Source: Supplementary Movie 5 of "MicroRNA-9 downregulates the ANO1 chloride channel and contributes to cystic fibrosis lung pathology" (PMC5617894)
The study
The authors ask whether the microRNA miR-9 acts on ANO1, a calcium-activated chloride channel, in airway epithelial cells. They test a target site blocker (ANO1 TSB), a modified oligonucleotide designed to cover the miR-9 site in the ANO1 messenger RNA.

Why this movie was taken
It is the treated half of a wound test; Supplementary Movie 4 is the TSB control. Primary human bronchial epithelial cells from cystic fibrosis patients (F508del/F508del), cultured at an air-liquid interface, received ANO1 TSB on the apical face daily for three days. A wound was then made with a tip frozen in liquid nitrogen and filmed at 37 °C and 5% CO2. The view is a single grey panel; no fluorescent marker is mentioned. The description gives about 4 h at one image per 10 min; the printed clock (h:min:s) runs from 0 to 03:54:59, and the file has more distinct frames than that interval would give. No scale bar is visible in the first or last frame.

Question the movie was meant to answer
How do the cells around the wound behave over about 4 h after ANO1 TSB treatment, and does the wounded area change?

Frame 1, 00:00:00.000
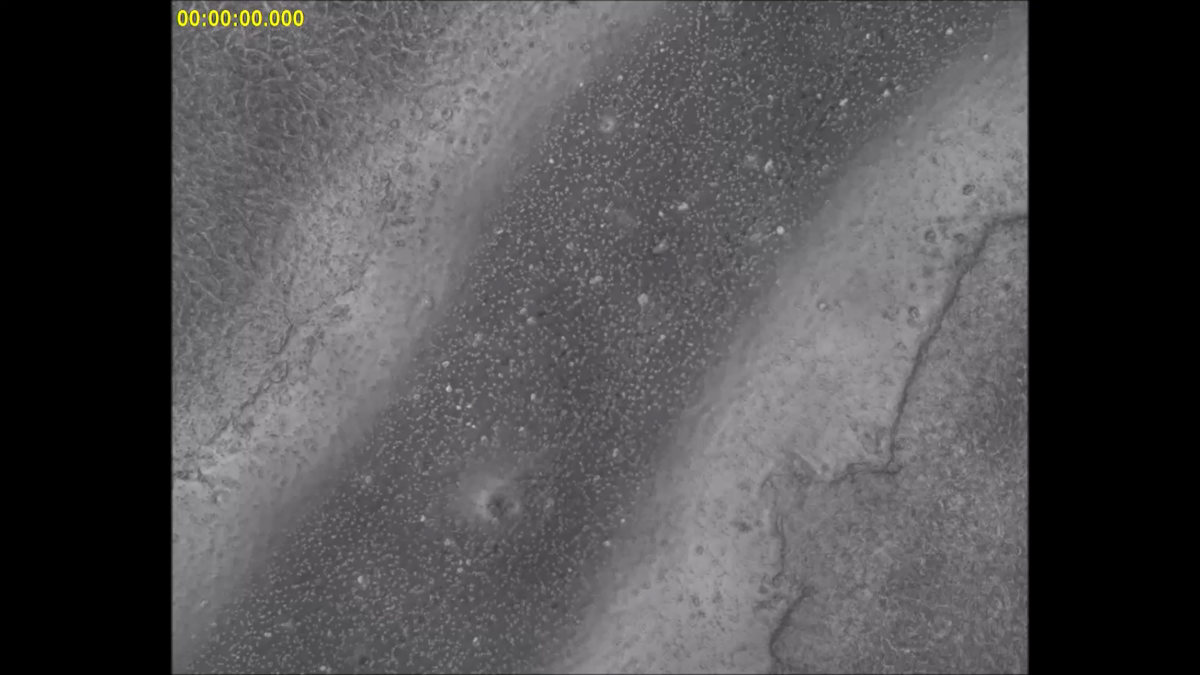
Fully differentiated bronchial epithelium is a pseudostratified sheet of ciliated and secretory cells over basal cells, sealed by apical junctions and grown on a porous filter with air above. After injury, epithelia like this usually close the gap by flattening and crawling as a connected sheet, with proliferation contributing later. These F508del/F508del cells have defective CFTR, so ANO1 offers an alternative route for apical chloride exit. miR-9 binding to ANO1 messenger RNA would be expected to lower the channel's level; the blocker should shield that site and let ANO1 rise. The test is whether the treated epithelium then repairs its wound, but ANO1 and chloride flux are not visible here.

The epithelium has just been breached. Dense, finely textured tissue survives on both flanks, and on one side it ends at a sharp, jagged border, as if the sheet had fractured or lifted; the opposite border is fainter and broken. Between them, the central strip lacks recognisable cells, and its evenly scattered small dots are probably filter pores. The smooth paler zones beside it are ambiguous: they could be freeze-killed cells, thin residual tissue or bare filter shaded by a liquid meniscus. The jagged tissue borders are therefore safer markers of repair than the edges of the dark strip. No migration can be judged yet.

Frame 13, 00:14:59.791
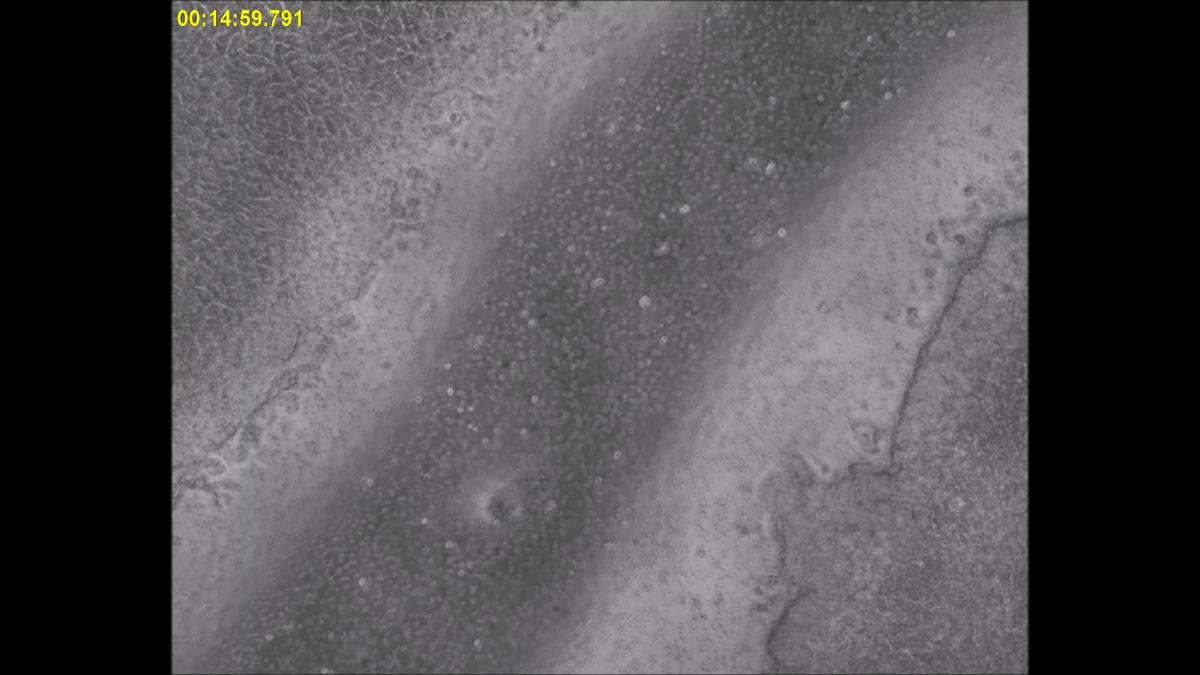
The epithelium on the broken side is already moving into the wound in these first 15 minutes. Its lobed and rounded profiles, and the intact sheet for at least 100 µm behind them, shift together about 4–7 µm toward the gap while specks on the wound floor stay in place (scale taken from the control movie's bar, assuming the same magnification). On the sharp side only the lowest bulge clearly follows, by 4–5 µm; the long upper border hardly moves. A rounded outline in the notch, present from the start, becomes clearer and also shifts slightly.

A shared movement of edge and sheet fits marginal cells pulling on the filter while junctions tow their neighbours. Elastic relaxation of the freshly torn sheet is the main alternative this early, and would be expected to die away within a short time. Swelling of single damaged cells would not carry the sheet behind them.

The small dots in the central strip blur together without moving, which fits a focus change over fixed filter pores rather than cells covering them; the same shift may sharpen the lobes. An effect of the blocker cannot be judged yet.

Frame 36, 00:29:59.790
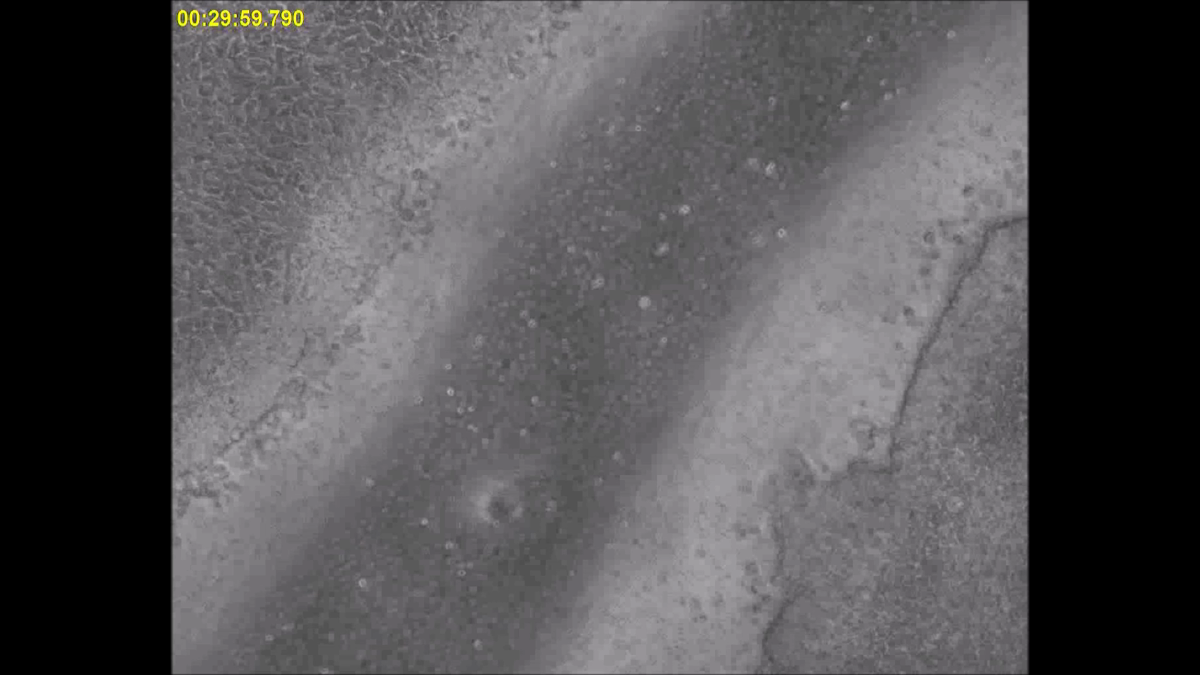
The epithelium on the broken side keeps advancing at about the same pace. The rounded cells along its edge and the intact sheet behind them gain another 5–8 µm while specks on the wound floor stay in place, so this is not stage drift. The branched lobes along this edge give way to a more continuous row of rounded profiles. Opposite, the lowest segment bulges about 4 µm farther into the gap, the notch gains perhaps 2 µm, and the long upper border holds position.

The pace has not slowed since wounding, which favours early crawling by cells still attached to the sheet, probably with actin-driven protrusions pulling on the filter. Passive relaxation of the injured margin should slow down, so continued advance is the test. The gap, nearly half a millimetre wide, is still almost as large as at the start.

The filter dots fade further and larger specks turn into small rings, as a focal shift would produce, and image compression removes more detail; neither is evidence of cell cover.

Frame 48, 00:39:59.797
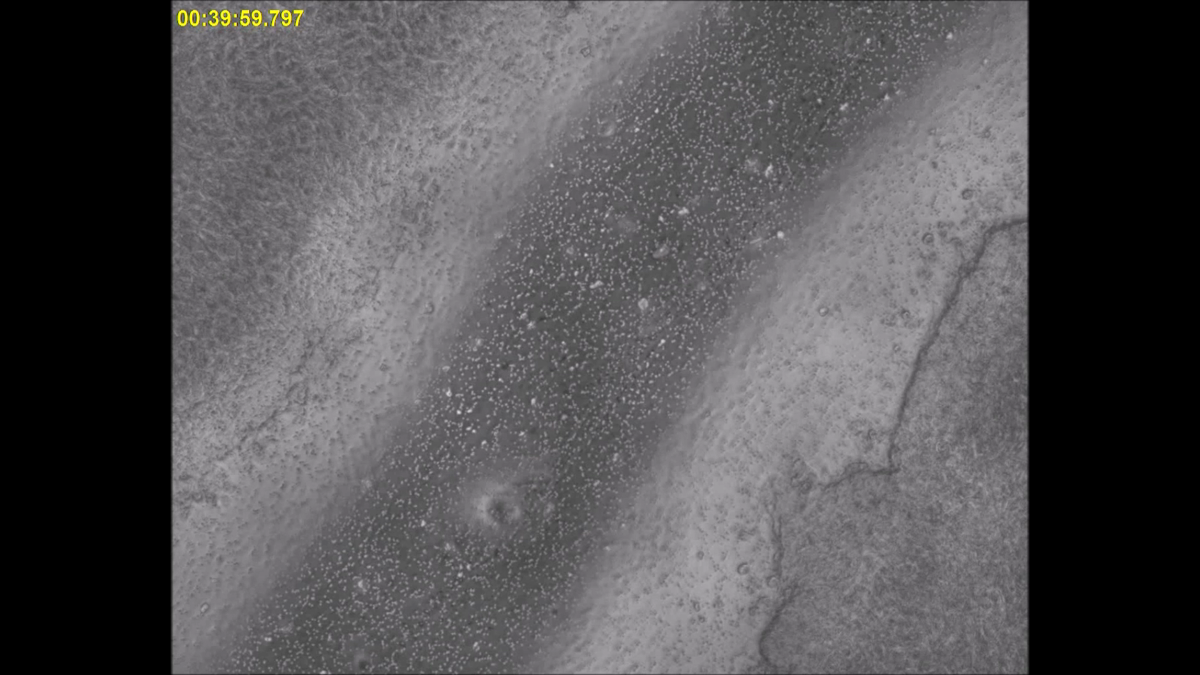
The epithelium on the broken side continues to creep toward the gap, though more slowly: edge profiles and the sheet behind them gain only about 1.5–3 µm in these ten minutes against the floor specks. The lowest bulge of the sharp border gains about 2 µm, while its notch and upper stretch stay in place. Such small steps are easily missed because the whole view changes at once: the row of rounded profiles loses definition as the filter dots become crisp and the cell outlines in the intact sheet soften, as a focal shift toward the filter would do.

The slower step would fit marginal cells renewing their adhesions, or a fading elastic relaxation; ten minutes cannot separate the two.

Similar fine pits now show across the paler zones as well as the central strip. This favours one filter, unevenly shaded by liquid, between the surviving tissue borders. A thin layer of cells would let the pits show through, so visible pits do not prove that the filter is bare.

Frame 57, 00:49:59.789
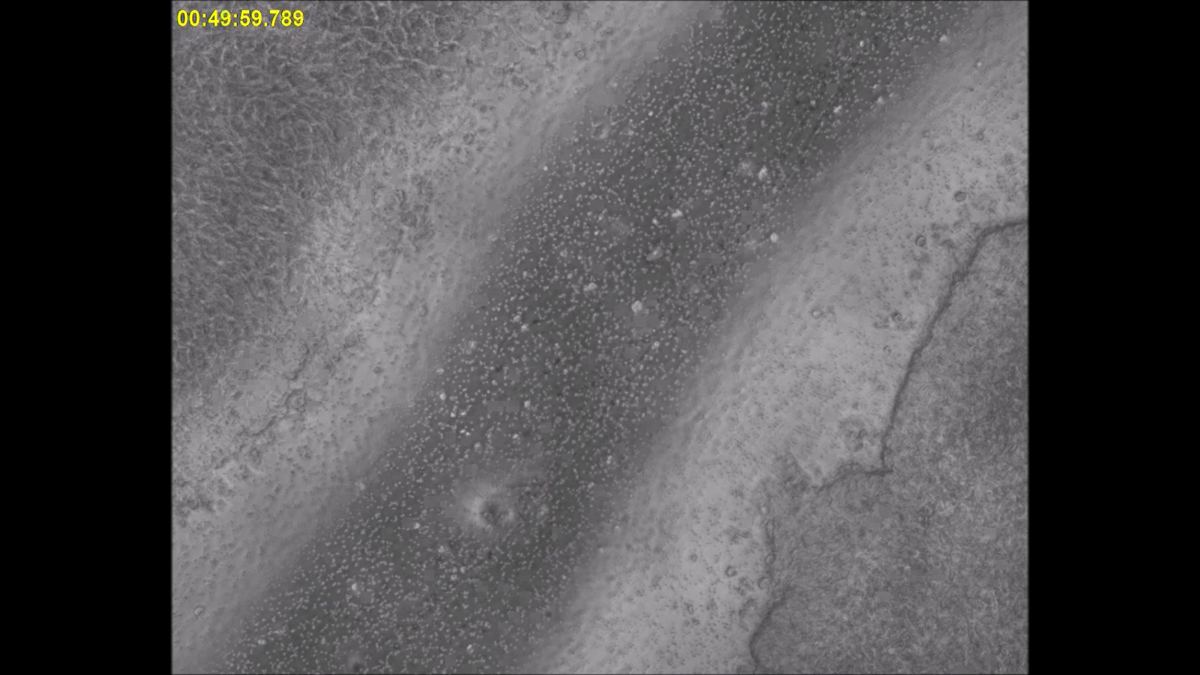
The epithelium is closing in from the broken side, which the drift of the whole field partly hides. Relative to fixed specks on the wound floor, the rounded profiles of that margin and the intact sheet behind them gain about 3–5 µm in ten minutes, faster than in the previous ten, so the movement is not simply dying away as elastic recoil would. The lowest bulge of the sharp border gains nearly 3 µm and its notch corner less than 2; the upper stretch moves only with the stage.

Cell outlines in the intact sheet and looped profiles along the broken margin become clearer again while the filter dots soften slightly, a focal effect and not the arrival of new cells. The rounded cluster in the notch has moved about 4 µm outward, farther than the border beside it; it could be debris carried or pushed ahead, or a few loose surviving cells.

Marginal cells are probably already crawling, with junctions passing the pull back into the sheet. Nothing here yet distinguishes an effect of the blocker.

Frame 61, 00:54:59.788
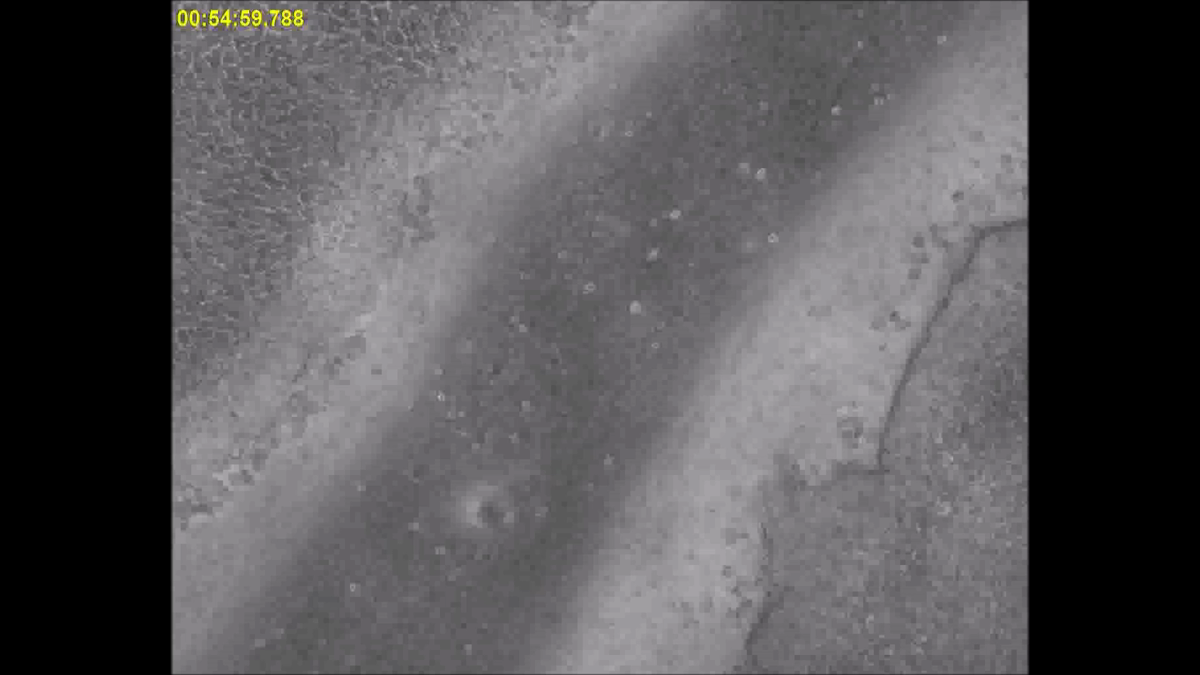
The epithelium advances from both sides in these five minutes, faster on the broken side. There the rounded margin and the sheet behind it move about 2–3 µm nearer the gap than the floor specks, continuing the same slow creep. On the sharply bordered side the notch and lowest bulge gain only about 1 µm, close to the detection limit, and the upper stretch less.

A shared displacement along a connected margin fits collective crawling better than swelling of single cells. Marginal cells are probably gripping the filter with new protrusions while intact junctions carry their neighbours along; relaxation of the torn tissue becomes less likely as the pace persists.

The filter dots vanish everywhere at once as fine image detail is lost, so this is not cell cover. The wound remains essentially open, and no blocker effect can be judged.

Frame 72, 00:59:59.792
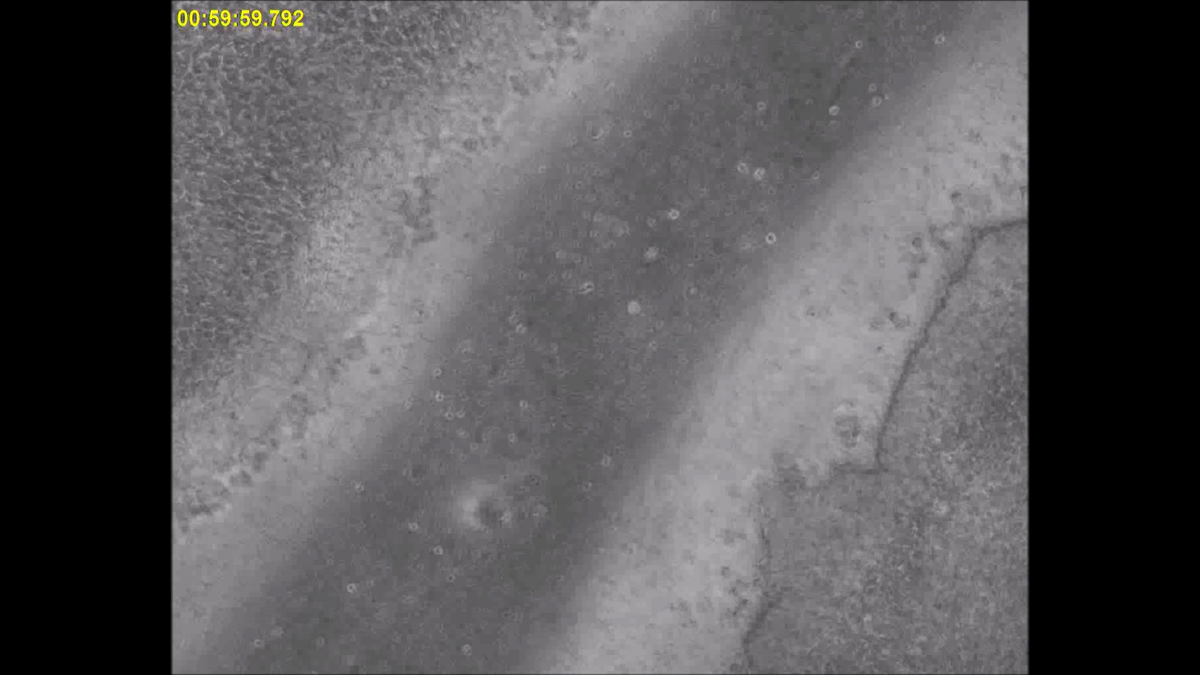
The epithelium on the broken side takes another step of about 3 µm into the wound, with the intact sheet moving along with its lobed edge. After an hour this margin has advanced roughly 20–35 µm against the floor specks, at a fairly steady pace, which is better explained by crawling cells towing their neighbours through junctions than by a brief elastic recoil.

The sharply bordered side makes no measurable gain in these five minutes: its border and notch corner move only as far as the fixed specks, so this is stage drift. The rounded cluster in the notch barely moves now, although since wounding it has shifted about 15 µm away from the border. It is therefore not tethered to that edge, and may be debris that was pushed along or a few loose cells.

Filter dots and fine granularity in the intact sheet sharpen together as image detail recovers, so neither reports new cell behaviour. After one hour most of the gap is still open.

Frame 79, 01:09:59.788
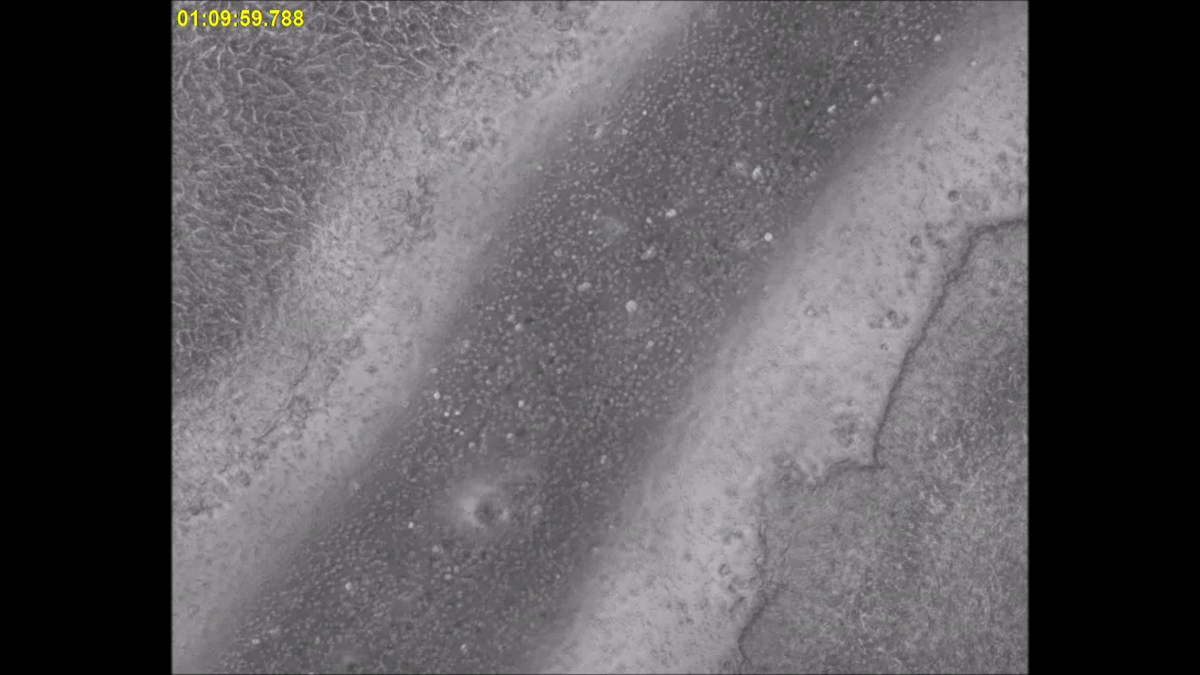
The epithelium on the sharp side now gains ground: its notch corner and lowest bulge move about 3 µm farther into the gap than the floor specks in these ten minutes, while the upper corner gains only about 1 µm. The broken side slows to about 1–2 µm. The two margins therefore do not advance in step, as expected if cells along each edge pull independently and intermittently, with junctions spreading each pull through the sheet. Elastic relaxation does not readily explain a side that speeds up an hour after wounding.

The crisp network of cell outlines in the intact sheet behind the broken margin, and a thin dark line along that margin, emerge together as the filter dots turn bright throughout the strip, as a focal change would produce, so they do not show junction remodelling or a new leading edge. The dots do show that no thick layer of cells has covered the central strip. Fine pits across the paler zones fit filter that is bare or only thinly covered.

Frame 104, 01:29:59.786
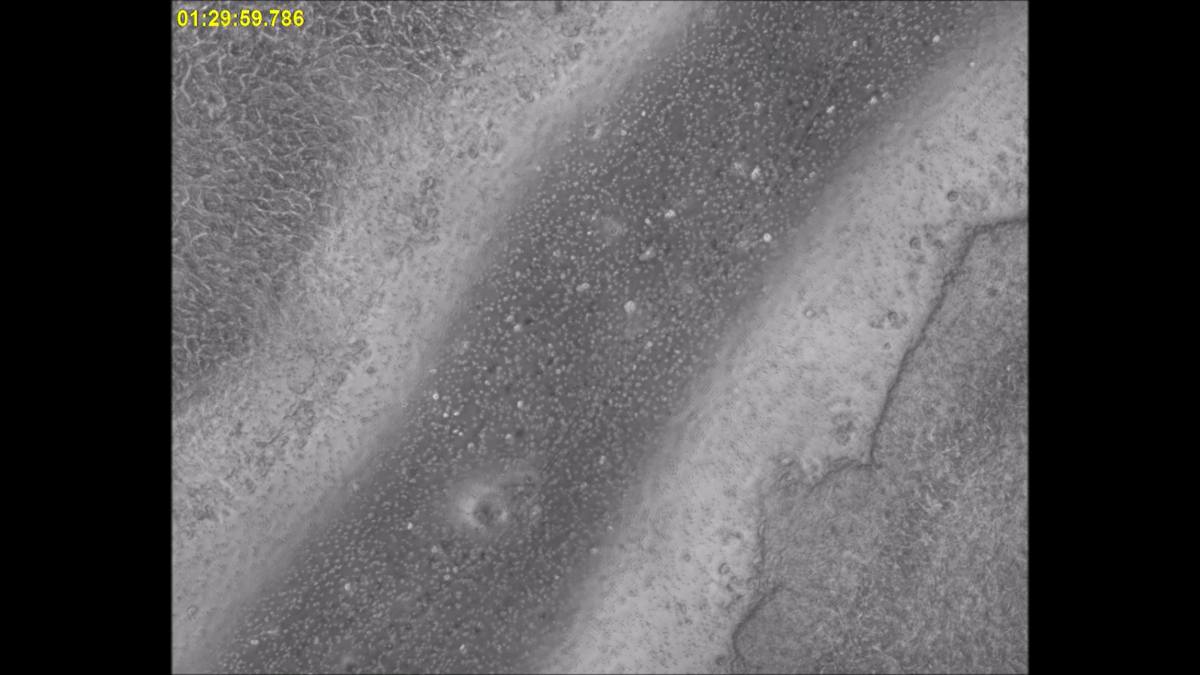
The epithelium creeps into the wound from both margins. On the broken side the lobed edge and the intact sheet behind it move about 5–7 µm in 20 minutes, again the larger step. On the sharp side the lowest bulge gains about 4 µm and the notch corner about 3, while the upper end barely moves, so the edge advances unevenly. Floor specks are almost stationary, which rules out stage drift. Marginal cells are probably extending actin-driven protrusions and pulling on the filter, while junctions keep each border connected. A gradual advance at this stage favours active crawling over the spreading of a torn, elastic sheet.

The rounded cluster in the notch now stays with the floor as the border approaches it, as debris or dead cells would.

Across the gap, the thin dark line breaks into lobed profiles; focus may contribute to their look, but not to their shared displacement. Crisp pores show that the central strip remains open; without the control, this advance cannot be credited to the blocker.

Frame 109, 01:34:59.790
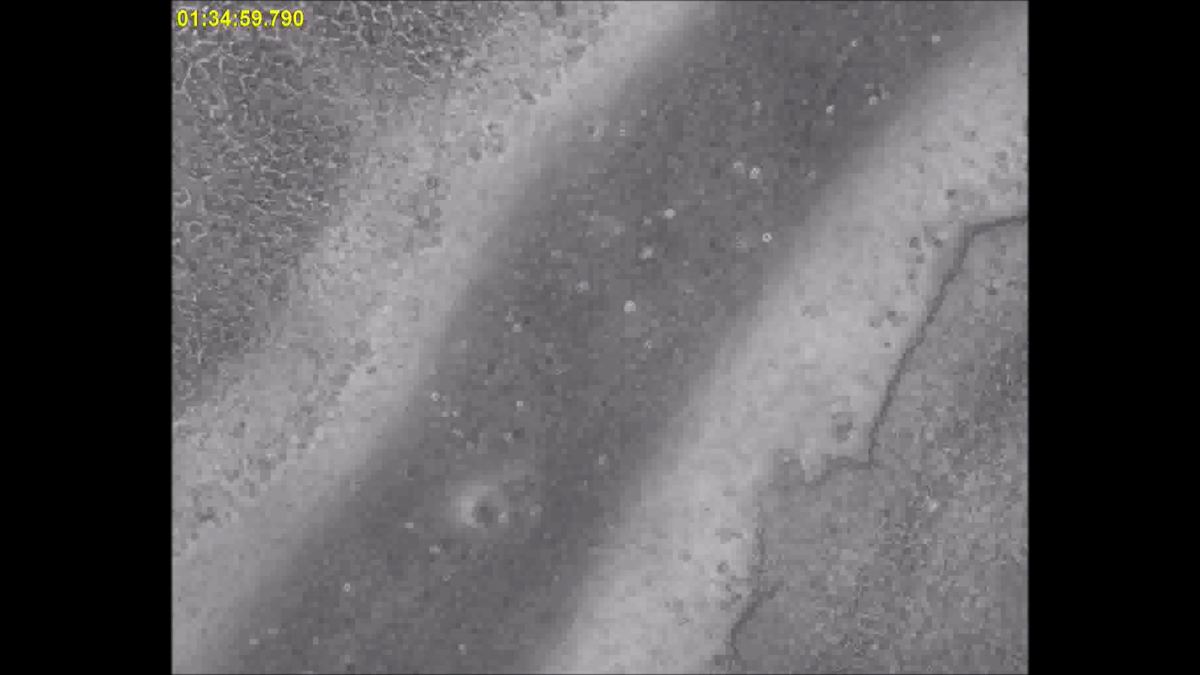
The epithelium on the broken side moves about 2–3 µm farther into the wound in five minutes. Rounded profiles along the margin and the intact sheet behind them shift together against fixed floor specks, so these are probably surviving cells moving with attached tissue and not loose cells being pushed. No smooth leading edge is visible; the margin stays lobed.

The sharply bordered epithelium gains only about 1 µm at its lowest bulge and less at the notch and upper corners, near the limit for this coarse frame. The direction matches the advance at 90 minutes. The rounded cluster in the notch again stays with the floor, as debris or dead cells would.

Filter pores, lobed profiles and fine tissue texture fade together with lost image detail, so the pores have not been covered by cells. The wound remains mostly open.

